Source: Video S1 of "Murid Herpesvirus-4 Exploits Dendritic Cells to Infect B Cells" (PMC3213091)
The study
The authors study Murid Herpesvirus-4 (MuHV-4), a mouse gamma-herpesvirus that persists in B cells, and ask what part dendritic cells (DCs) play in how it colonizes its host. Alongside infections of mice, they expose DCs grown from mouse bone marrow with GM-CSF to the virus in culture and look at the cells.

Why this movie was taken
It is live imaging to go with stainings of fixed DCs. The DCs were given MuHV-4 carrying eGFP on the virion protein gM (3 p.f.u. per cell) and filmed about 6 h later by time-lapse confocal microscopy, one image every 8 s for about 7 min. Left panel: eGFP fluorescence, shown in white on black. gM is a late lytic gene, so eGFP at this time is expected to come mainly from the input virus particles rather than new viral expression. Right panel: the matching phase contrast image of the same field. No uninfected control is shown. No scale bar or clock is printed.

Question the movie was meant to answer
What are the shape and behaviour of individual DCs at this time after virus exposure, and do they relate to the eGFP signal?

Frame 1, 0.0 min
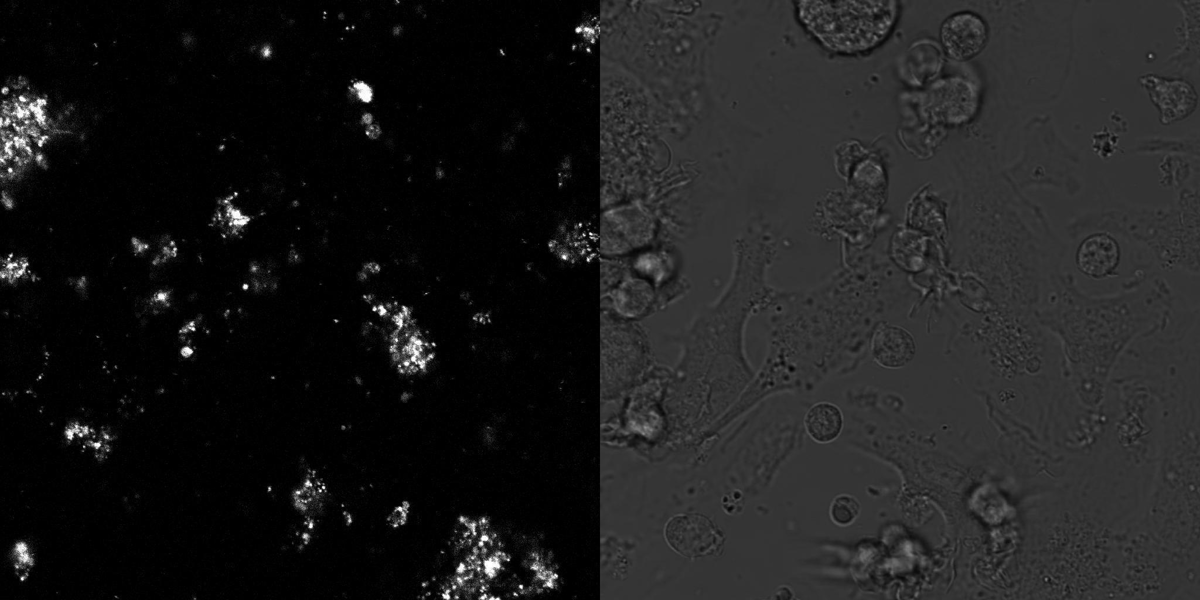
The culture holds bone-marrow cells grown with GM-CSF, a mixture of DCs with macrophage-like cells and less mature precursors. DCs sample their surroundings by extending and ruffling actin-rich membrane, and they take up particles into endosomes by endocytosis, macropinocytosis and phagocytosis. A virus can use such uptake to enter, or be degraded there. MuHV-4 carrying gM-eGFP marks where virion protein goes, so the movie can ask whether cells holding it differ in shape and movement from those without.

About 6 h after exposure the cells differ strongly in both. Some are broad, thinly spread and granular, some are compact with ruffled or spiky edges, and others are small, smooth and round. gM-eGFP sits in dense clusters of puncta, mainly over granular cells and some of the clumped cells, while several isolated round cells carry almost none. The puncta fit virions or their remnants concentrated in endocytic compartments, although surface-bound particles, aggregates and some new gM cannot be excluded, and autofluorescent granules could contribute without an uninfected control. Round cells may be precursors, poorly attached or dying cells, and nothing here shows that virus set any cell's shape. Motility cannot be judged from one frame.

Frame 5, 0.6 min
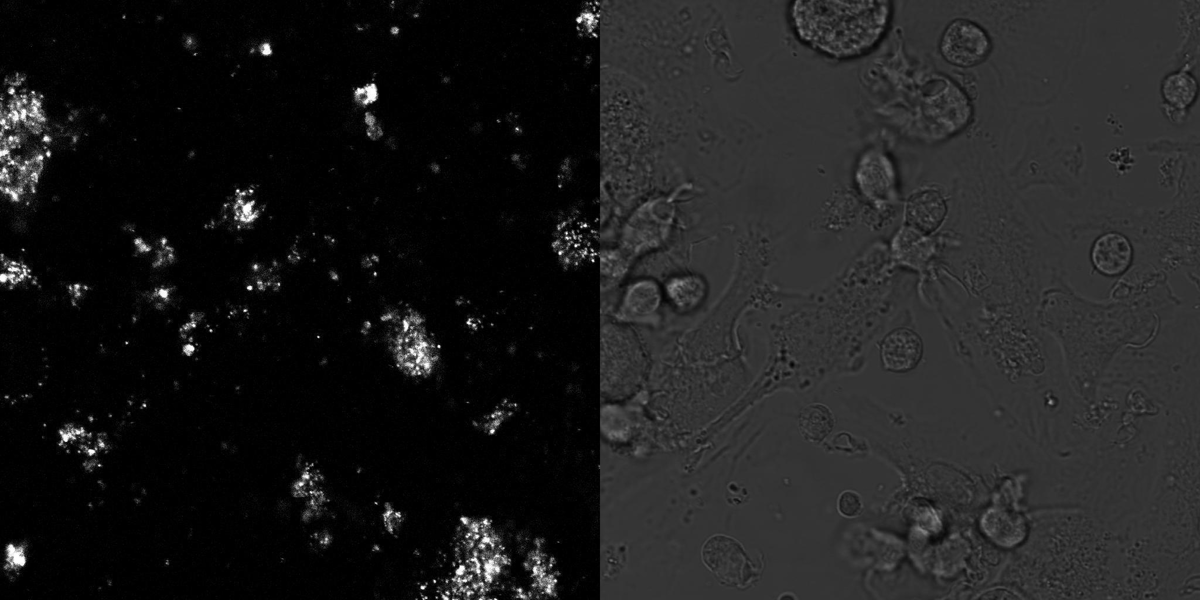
The compact DC-like cells are remodelling their surface within seconds, while the broad granular cells hold their place. In about half a minute the central ruffled pair rearranges, its two bodies staying side by side, and the lower one bears several thin, radiating processes. Cells in the lower clump push out spiky arms, then pull many back. Such fast, reversible extension probably reflects actin assembly and turnover with myosin contraction, and would let a cell probe its neighbours and gather material.

The densest gM-eGFP clusters stay with the flat granular cells, their puncta shuffling locally as endosomes moving on microtubules might. Label also rides on active cells. In the upper clump a bright cluster bulges outward and back with the edge of a ruffled cell, and in the lower clump puncta on one compact cell go from a patch to a ring to an arc as it rounds up. The radiating cell shows little signal, so activity and label do not separate cleanly. One faint cluster on the right brightens within seconds, more likely puncta entering focus than new gM synthesis.

Some round cells shift or bulge, so not all are inert.

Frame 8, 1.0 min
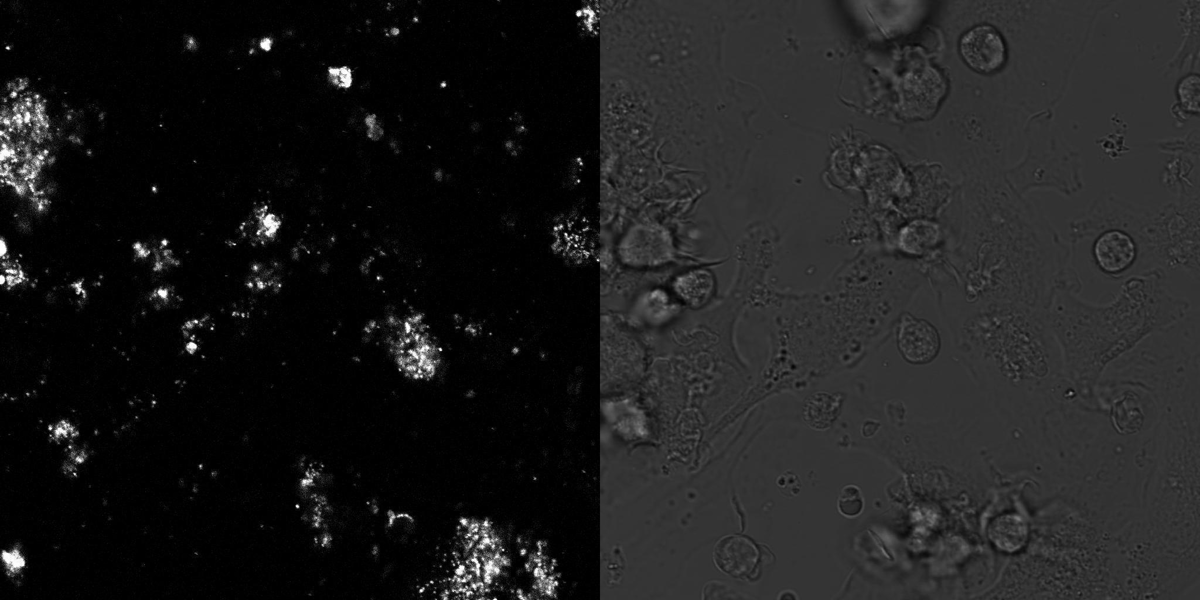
The compact DC-like cells keep swapping one kind of protrusion for another. The central radiating cell draws in its processes within seconds and becomes compact, while its upper neighbour ruffles and spreads into folded membrane. A cell in the left clump throws out a fringe of spikes, and one round cell at lower left suddenly bears a long thin process, so it is alive and can protrude.

One active cell now clearly carries gM-eGFP: in the upper clump a bright cluster, at times ring-like, shifts in step with the ruffled cell, as expected for cargo in or stuck to it. At the lower clump gM puncta form an arc along a compact cell, perhaps peripheral vesicles or surface-bound virions.

Most flat granular cells hold their puncta in place. The right-hand cluster that brightened earlier has vanished as its cell reshapes, which favours movement through focus over new gM synthesis.

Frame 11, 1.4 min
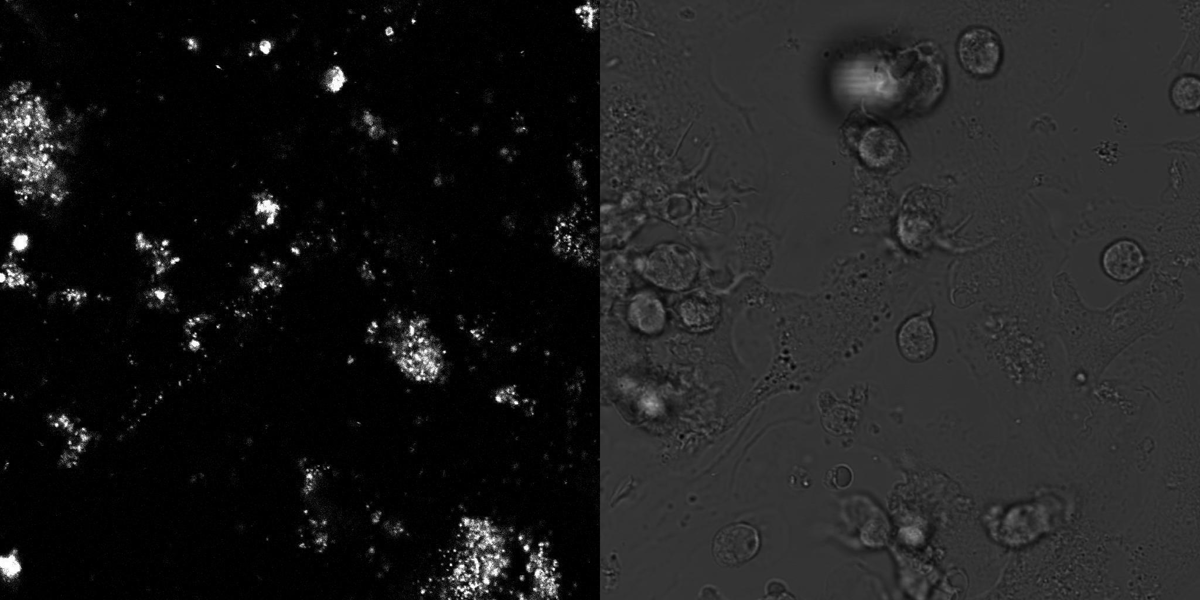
The compact DC-like cells now change contacts as well as outline. One cell leaves the lower clump, stretching at first and then standing apart as a ruffled body; the gM arc along its edge broke up within one frame as it reshaped, leaving a few puncta. At the top, the large granular cell that had lain at the edge of the field lifts out of focus and comes down against the cell with the bright gM cluster. That cell rounds up and then ruffles again with the label still on it, so label and ruffling can coexist.

The upper central cell gathers in its membrane and slides upward, its body almost without label. The nearby gM cluster shifts upward too, beneath a granular sheet that still joins it to the cell. This sheet could be the cell's own trailing part or a second, flatter cell stuck to it. The lower neighbour sends out new long processes.

The right-hand cluster returns as its cell flattens, again favouring focus over synthesis. In the broad granular cell, gM puncta line up along the drawn-out end, perhaps as endosomes on microtubules. The lower-left round cell has withdrawn its process.

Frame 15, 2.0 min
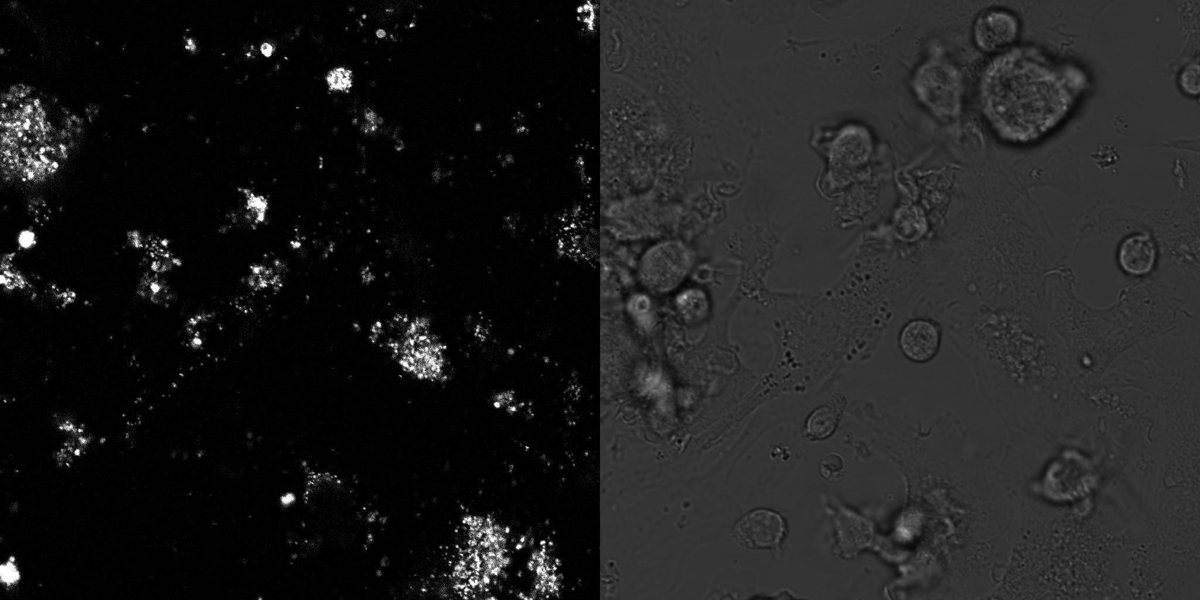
The compact DC-like cells stay highly mobile while most flat granular cells hold position with their gM-eGFP. The large granular cell, about twice as wide as its neighbours, passes across the ruffled cell at the top, drops back into focus and comes to rest on its other side. So fast a shift suggests a loosely attached cell rolling or drifting rather than crawling, and it carries almost no gM in this plane. The bright cluster stays within the ruffled cell's outline but hardly moves as that cell's body rounds and spreads, so it may mark a part held to the substrate.

The upper central cell unfolds into ruffled membrane, and the gM patch in the granular sheet below moves with it, which supports an attachment between them. The radiating cell folds its processes in.

The cell that left the lower clump trails a gM-labelled lobe at about 1.6 min. The lobe fades from the plane as the cell rounds up and moves farther away, so a mobile cell can carry virion cargo that is seen only at times. Beside that clump, a gM spot appears within seconds with no cell body beneath it, perhaps a loose virion aggregate entering focus.

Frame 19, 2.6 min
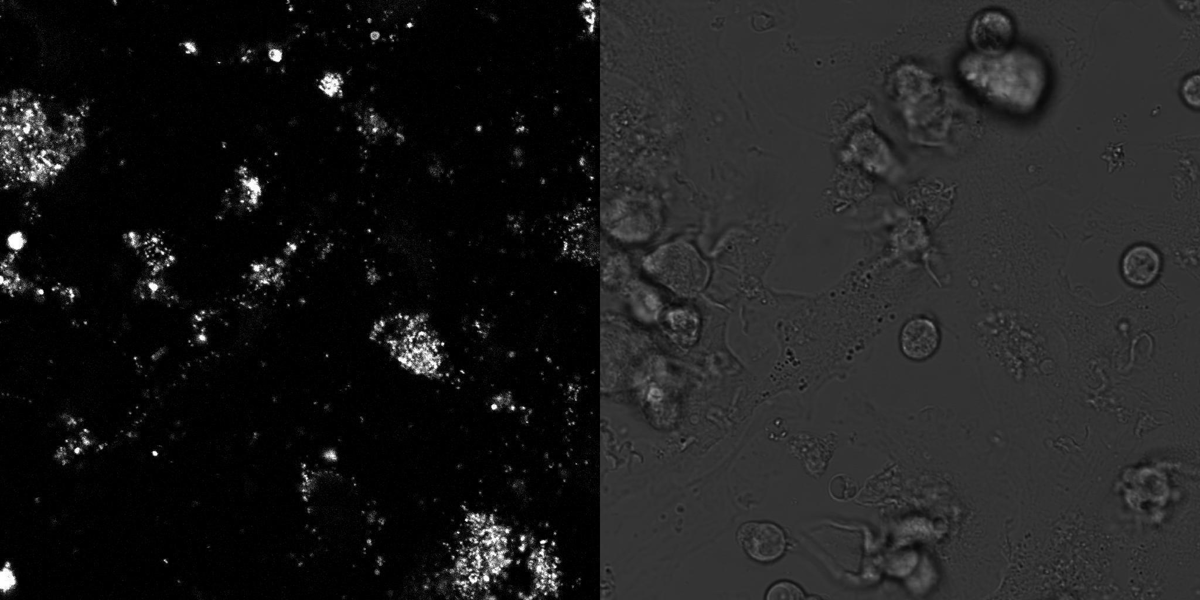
The mobile cells keep crawling, ruffling and probing. The cell that left the lower clump fans out broad processes, contracts, then ruffles again more than a cell diameter farther on, with little gM-eGFP now in this plane. That is fast for crawling, so loose attachment and drift probably help. Its former clump sends long, branched processes toward the lower-left round cell, perhaps probing it; contact is not clear.

In the left clump a rounded cell becomes angular and throws out long, fine processes, and one of the central pair radiates spikes again. An isolated round cell briefly forms a point and withdraws it, so low label does not mean inert. The large rounded cell at the top lifts out of focus, again suggesting weak attachment.

Most flat granular cells keep their gM clusters. A row of puncta along the edge of the flat cell beside the lower clump stands out again; it lies more than a cell diameter from where the departing cell's arc was, and is a separate structure. The gM patch below the upper central cell creeps upward, consistent with attachment to that cell. The labelled patch at the lower-left edge slides with dark droplets nearby, so even a flat cell's sheet can creep.

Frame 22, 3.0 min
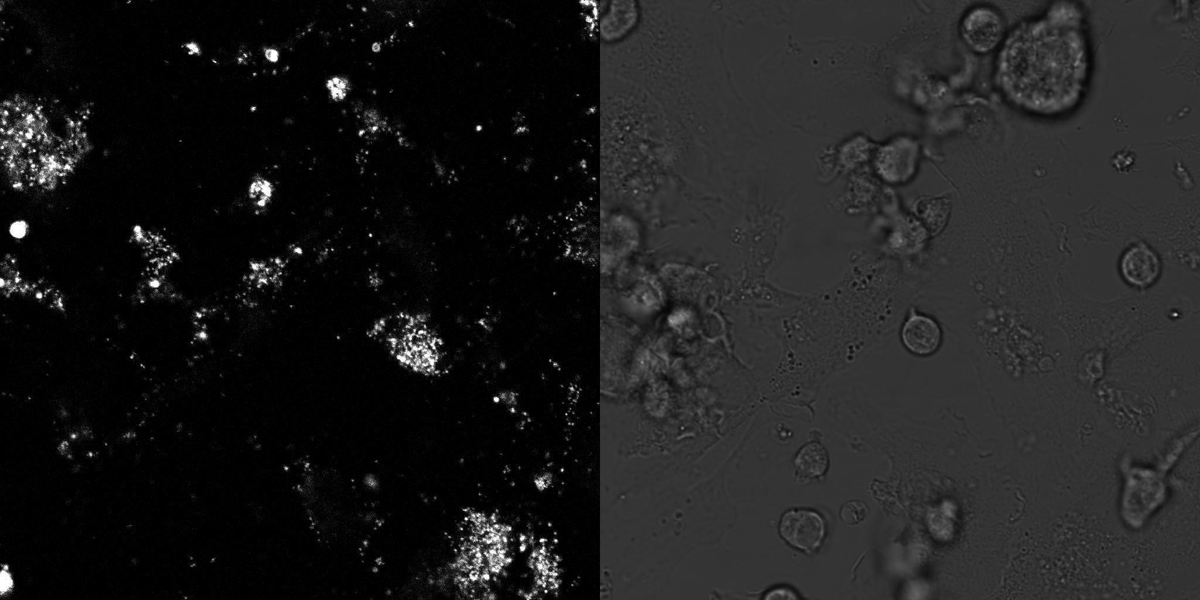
The mobile DC-like cells remake their shape again, and the cell that left the lower clump shows gM-eGFP once more. It changes from a ruffled ball to a tapered body with one long process, perhaps crawling or anchoring. As it does so, a gM cluster appears over it within about 16 s, more likely entering focus than new synthesis, since this cell had shown label before.

The lower clump has withdrawn its branched processes and lifted partly out of focus. The gM spot nearby wanders over the thin flat cell with no cell body beneath it, then dims, which suits a loose virion aggregate better than cargo of a mobile cell. The central pair pulls in its spikes and compacts. Above it, a rounded cell slides aside while the gM patch condenses over the granular sheet, so which cell owns it remains unclear.

At lower left, a thin granular patch with little gM draws into a small round cell, so round and spread shapes can interconvert. Most heavily labelled flat cells barely move, but the gM cluster at the spread edge beneath the left clump falls to about a fifth of its starting signal as the granular material there changes shape. Withdrawal, loss of focus or degradation could each do this.

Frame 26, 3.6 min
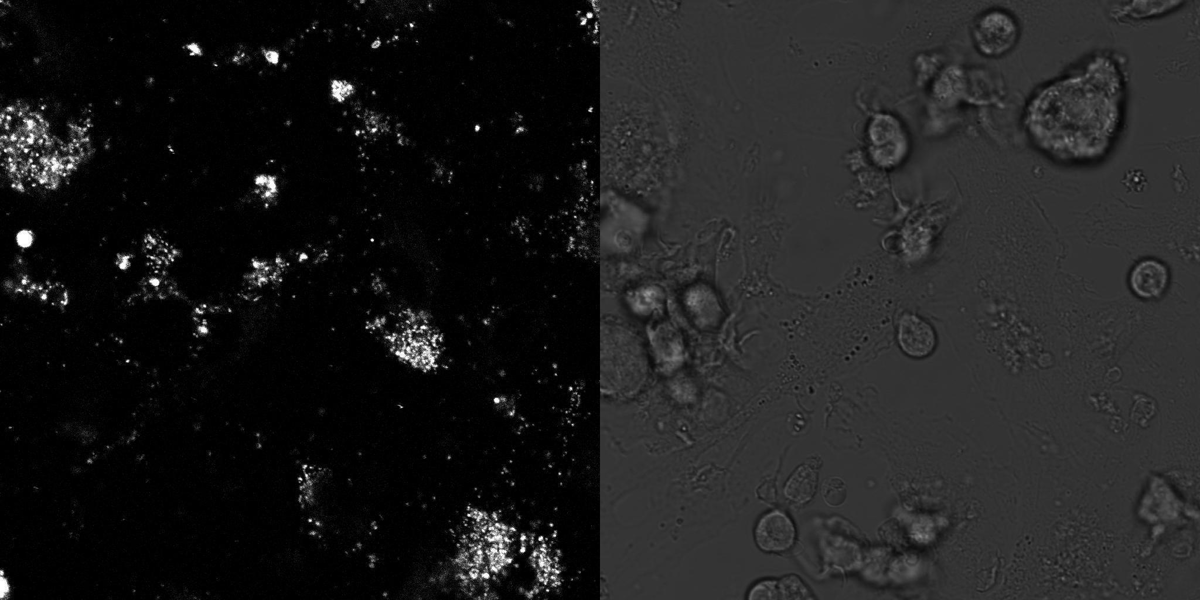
The mobile DC-like cells again rebuild their surfaces, with and without visible gM-eGFP. The central pair, now overlapping, rounds up and then radiates spikes within about 8 s, with almost no label in this plane. Its upper neighbour becomes a compact body with curling processes, while the gM patch stays in the granular sheet that still touches its base. In the upper clump the bright cluster stays within the ruffled cell as it throws out folds, so strong label does not prevent ruffling.

The lower clump unfurls a broad membrane fold, then compacts into a chain of ruffled cells. A gM cluster flashes over it for one frame, probably cargo crossing focus. The cell that left this clump withdraws its long process, and its gM vanishes as it reshapes, again favouring focus over synthesis.

Beside the left clump, a compact gM cluster separates from a flat labelled patch over tens of seconds, near long processes. It is perhaps cargo in, or virions stuck to, a moving cell. The labelled edge beneath this clump has now lost nearly all its signal.

At lower left, a small round cell becomes teardrop-shaped beside another round cell. Most other heavily labelled flat cells remain in place.

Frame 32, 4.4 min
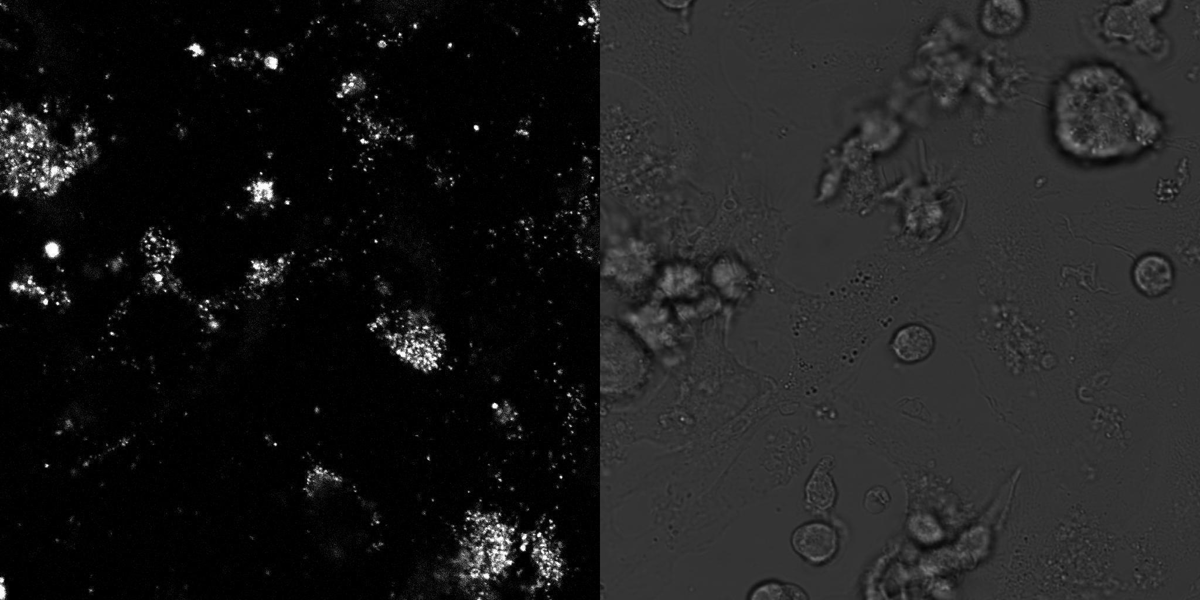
The mobile DC-like cells keep cycling between ruffles, spikes and broad folds, and one has migrated away. The cell that left the lower clump moves out of the field by about 4.1 min. Its former neighbours compact, spread a thin sheet, then draw out a long pointed process. gM puncta there form an arc along the edge of the flat cell. The overlapping central pair keeps radiating spikes and adds a curved fold, still with almost no gM in this plane. Its upper neighbour unfolds from compact to ruffled.

In the upper clump the bright gM cluster breaks into smaller groups and dims while its cell ruffles vigorously, as cargo being moved about or tilted out of focus would. Beside the left clump, the compact gM cluster dims, returns and dims again, as cargo crossing focus would. A uniformly bright round body there stays nearly still, then shifts quickly as the clump rearranges. It is perhaps a large cargo body, or an autofluorescent dying cell.

The right-hand cluster stays over its flat granular patch, dimming and recovering. A fine strand meets the isolated right-hand round cell, which might be its own process or the edge of a flat neighbour. Most heavily labelled flat cells stay put.

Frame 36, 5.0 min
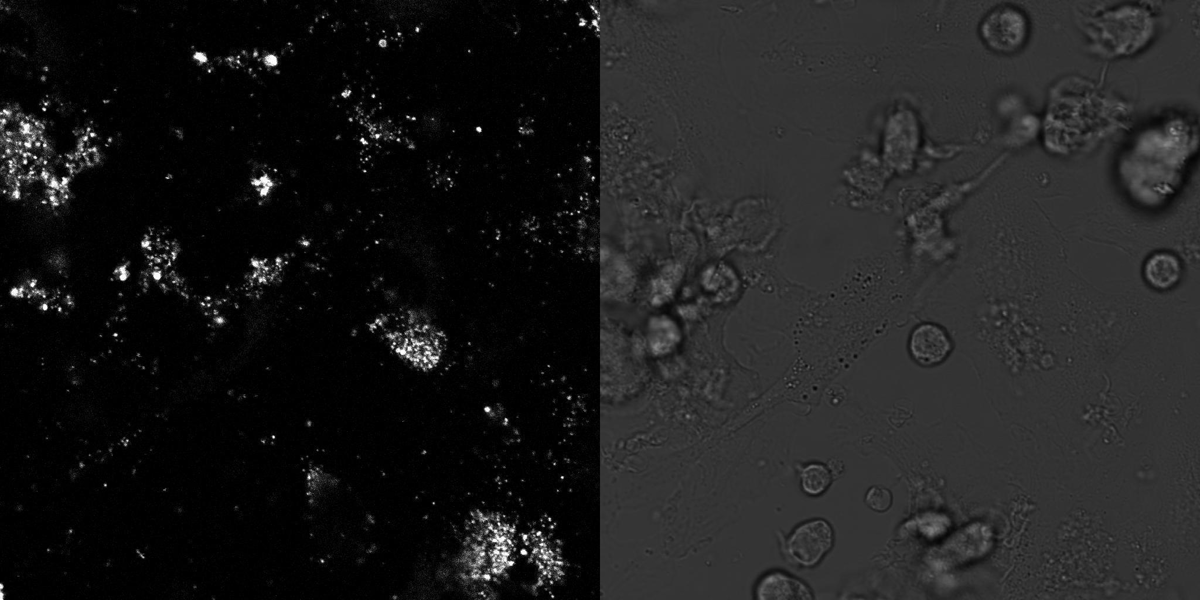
The mobile DC-like cells are reaching toward one another and shifting together. The upper ruffled cell stretches toward the large rounded cell, touches it, and within about 40 s sits where that cell was. The large cell slides aside, probably pushed or pulled because it is weakly attached, and a thin process now joins the ruffled cell to another cell above it. A gM-eGFP cluster travels with the ruffled cell's trailing part, then leaves the plane by 5.0 min, so this moving cell probably carries virion cargo. Flat puncta stay behind.

The central pair abandons its radiating spikes for one long, straight process toward that group, a more polarised shape, still with little visible gM. Its upper neighbour rounds and leans away from the granular sheet, but sheet and body stay in touch, and the gM patch remains in the sheet.

In the left clump, wavy processes become broad folds. The uniformly bright body blurs away while the compact gM cluster sharpens over a rounded cell, as expected for cells changing height. The teardrop cell rounds up; most heavily labelled flat cells hold place, although the labelled patch at the lower-left edge has nearly left the field with its creeping sheet.

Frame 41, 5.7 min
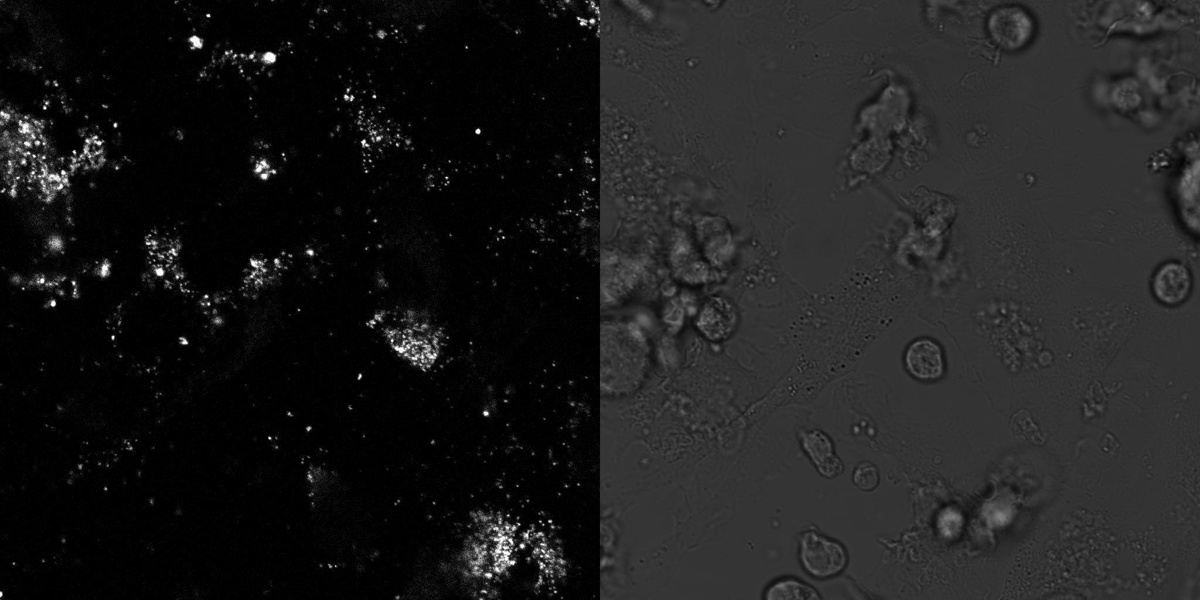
The mobile DC-like cells trade long reach for local contact. The central pair withdraws its long straight process within about 8 s, too fast for much net growth or loss of cell body, so probably by actin breakdown and myosin contraction. It passes through spikes and folds, and a thin strand now seems to link it to its upper neighbour. That neighbour spreads flat, then draws out lengthwise with the granular sheet as its lower end. The gM-eGFP patch moves within this stretched end while it loosens and dims by about half, so it now looks like label carried by this cell or by one firmly stuck to it.

The ruffled cell at upper right rounds up as the large cell is displaced almost out of view. A gM cluster flashes over it at 5.4 min, then vanishes as the cell blurs, which strengthens the idea that it carries cargo in and out of focus.

Nearly unlabelled small cells also deform: one at lower left stretches into a constricted, peanut-like shape, perhaps crawling, and an isolated round cell briefly forms a point. In the left clump folds compact, and its blurred bright body fades and returns. Most heavily labelled flat cells remain in place.

